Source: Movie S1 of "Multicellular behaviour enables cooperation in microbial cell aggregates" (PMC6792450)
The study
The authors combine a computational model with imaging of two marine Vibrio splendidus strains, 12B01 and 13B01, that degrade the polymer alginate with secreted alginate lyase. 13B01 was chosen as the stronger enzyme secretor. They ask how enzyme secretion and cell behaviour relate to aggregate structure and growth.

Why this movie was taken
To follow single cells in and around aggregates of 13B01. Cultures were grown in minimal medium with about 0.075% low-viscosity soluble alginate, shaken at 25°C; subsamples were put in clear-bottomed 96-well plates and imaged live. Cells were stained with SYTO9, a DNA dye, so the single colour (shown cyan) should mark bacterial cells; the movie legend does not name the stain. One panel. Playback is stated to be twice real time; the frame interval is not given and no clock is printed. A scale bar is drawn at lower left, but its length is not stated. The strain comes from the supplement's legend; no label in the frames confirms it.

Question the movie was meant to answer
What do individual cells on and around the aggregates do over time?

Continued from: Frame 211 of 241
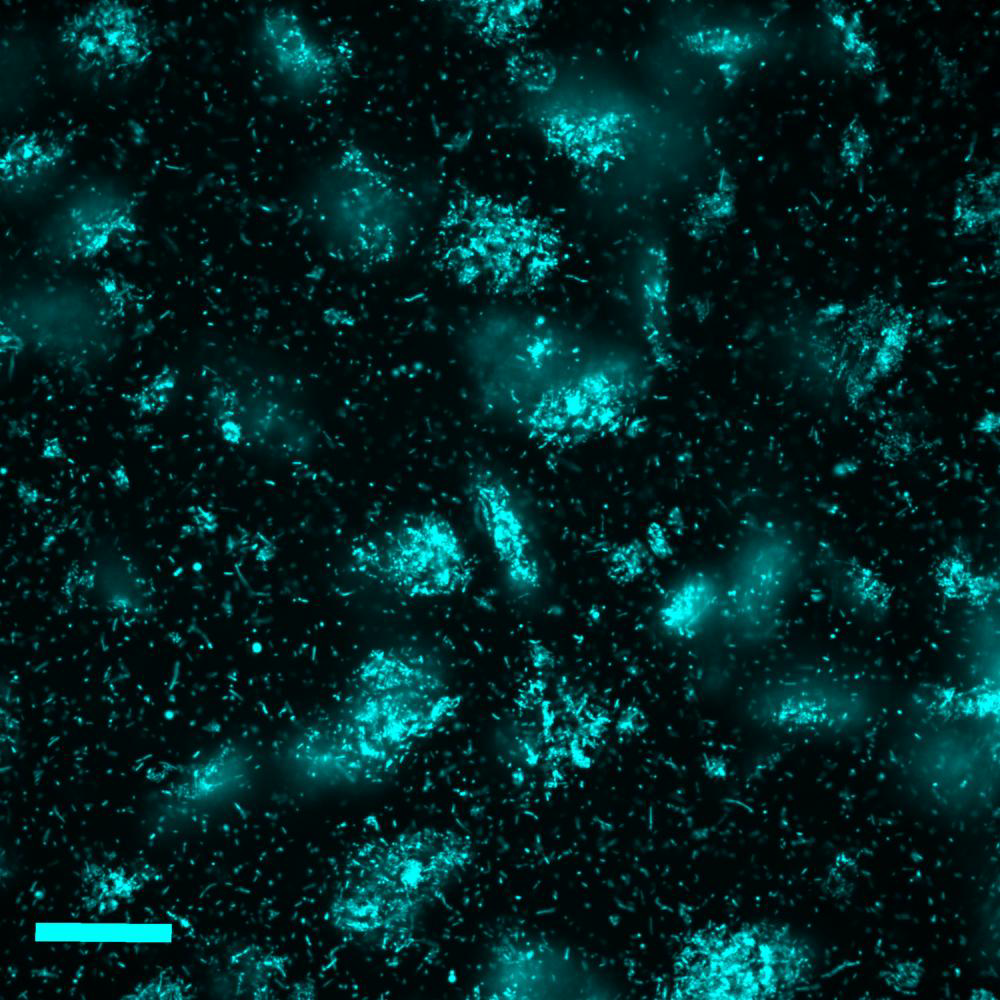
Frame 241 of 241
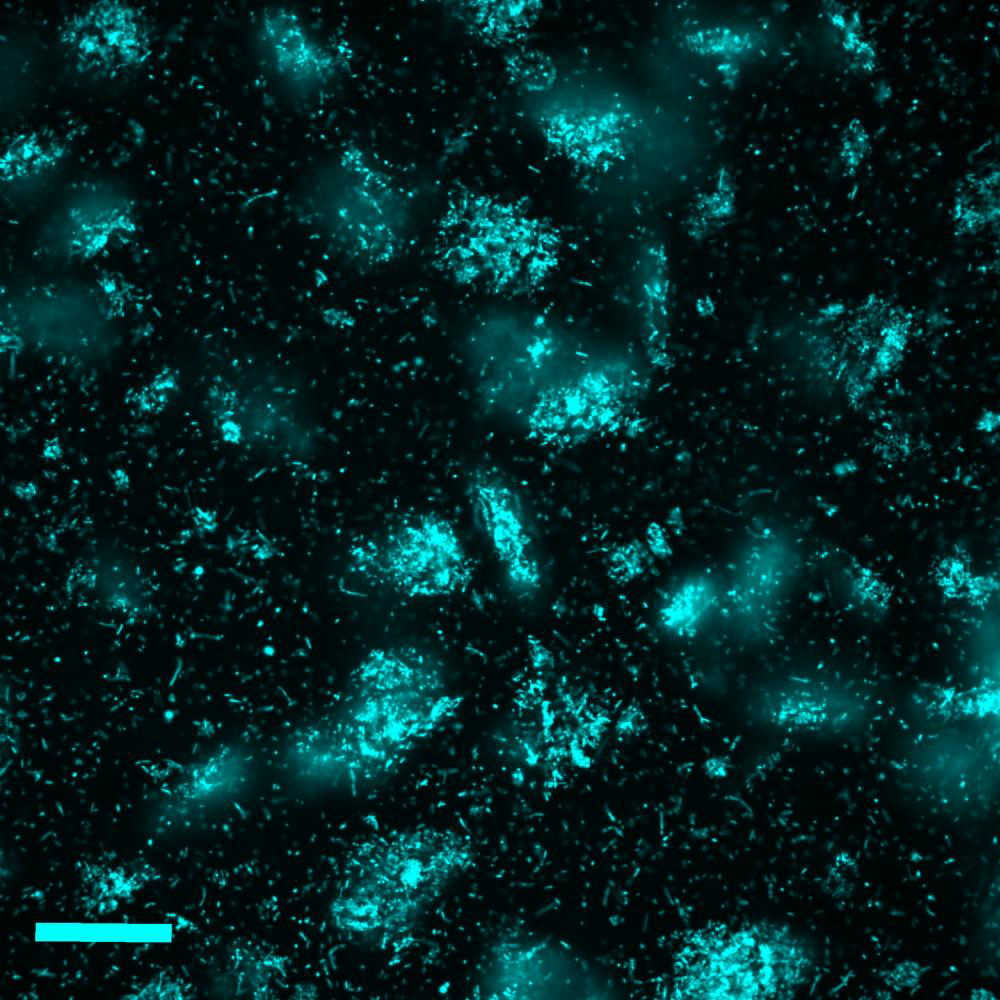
The long bodies stay loosely held while continuing to flex. The thin body beside the left edge of the rounded central aggregate sharpens into a long, clear hook and remains there, changing curvature. Sustained contact with the aggregate is not established, because a gap remains visible. The lower body of the familiar pair bows, straightens and bends again, while the upper one pivots about its upper end from an arc to nearly level. The body below the small cluster also swings toward level and becomes fainter. It is still near the cluster, as it has been throughout, which supports a lasting hold although its anchor is not seen.

The largest round body now moves sideways toward the central aggregates instead of toward the small cluster, while the lowest stays fixed, again as expected for free diffusion beside an anchored neighbour.

Across the movie, aggregates keep their clumps and gaps while dispersed cells diffuse around them. About nine in ten bright spots followed within aggregates stay fixed over 20 frames, against about one in ten in the fluid; margins lie between. The one cell pair seen settling on a margin and leaving shows that exchange can occur, but not how often. Growth and enzyme activity are not shown.

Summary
*Vibrio splendidus* 13B01 feeds by secreting alginate lyase, which cuts alginate outside the cell into oligomers small enough to import. Crowded cells can probably capture one another's products but also compete for them. In other work 13B01 secreted more lyase and aggregated less than 12B01 (PMC10119383). The movie shows only cell position, through a presumed DNA stain. With no clock, times are given as frames.

From frame 1 to 241 porous aggregates keep their outlines, clumps and cell-poor pockets. About 90% of the bright spots followed inside them stay fixed over 20 frames, against about 10% in the fluid; margins lie between. Dispersed cells wander without preferred direction or shared drift, as passive diffusion predicts.

A loosely held fraction lies between these states. Long bodies left of the central aggregates bend and pivot with little travel; one fades around frame 91 and returns by frame 121 after tilting through focus. Another stays near a small cluster by its upper end throughout. The signal rises about 40% overall, in background as well as cells, so it does not show growth. No break-up or mass recruitment is visible.

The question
Largely answered for this short period. Cells inside aggregates stay put; cells around them mostly diffuse, with no sustained swimming run found, although very fast swimmers could be missed. In the related *V. cyclitrophicus*, cells swim more on digested alginate than on the polymer (PMC11493405); limited motility here may have a similar cause, but staining or handling could also stop cells.

Exchange at edges is visible but rare. A pair of short cells appears to drift to the margin of an elongated aggregate at about frames 48-58, rests there, leaves at about frames 98-100 and comes apart by frame 120. A single rod holds on to a bright round body from about frame 39 to 71, then lets go. Crowding makes identities less than certain, and no rate of exchange can be given. At the margins, some long cells or chains flex in place; a hooked one becomes distinct beside the rounded central aggregate from about frame 190, but could be a resident tilting into view. Enzyme secretion and growth are not tested.

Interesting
First, long, bending bodies occur among much shorter rods (frames 61, 181, 241). They may be chains of unseparated daughters or filaments, possibly an early route to clonal clustering. I am confident they are flexible and loosely held, but unsure of their structure. A membrane dye would show septa, and time-lapse over several divisions would show their fate.

Second, aggregates contain persistent cell-poor pockets, and a small ring-like group sits beside an upper aggregate (clearest at frame 121). Cells may surround gel, matrix or fluid channels. The pockets are clear, their contents unknown. Fluorescent alginate, matrix stains and confocal stacks would distinguish these, and tracer beads would test permeability.

Third, of three neighbouring bright round bodies, one never moves while two diffuse at nearly the same rate (frames 91-241), and one of these carried a rod for about 35 frames. They could be rounded or dying cells, or tiny clumps. I am confident of the motion, not their identity. Propidium iodide, high-resolution imaging and tracking beside killed cells or beads would help.

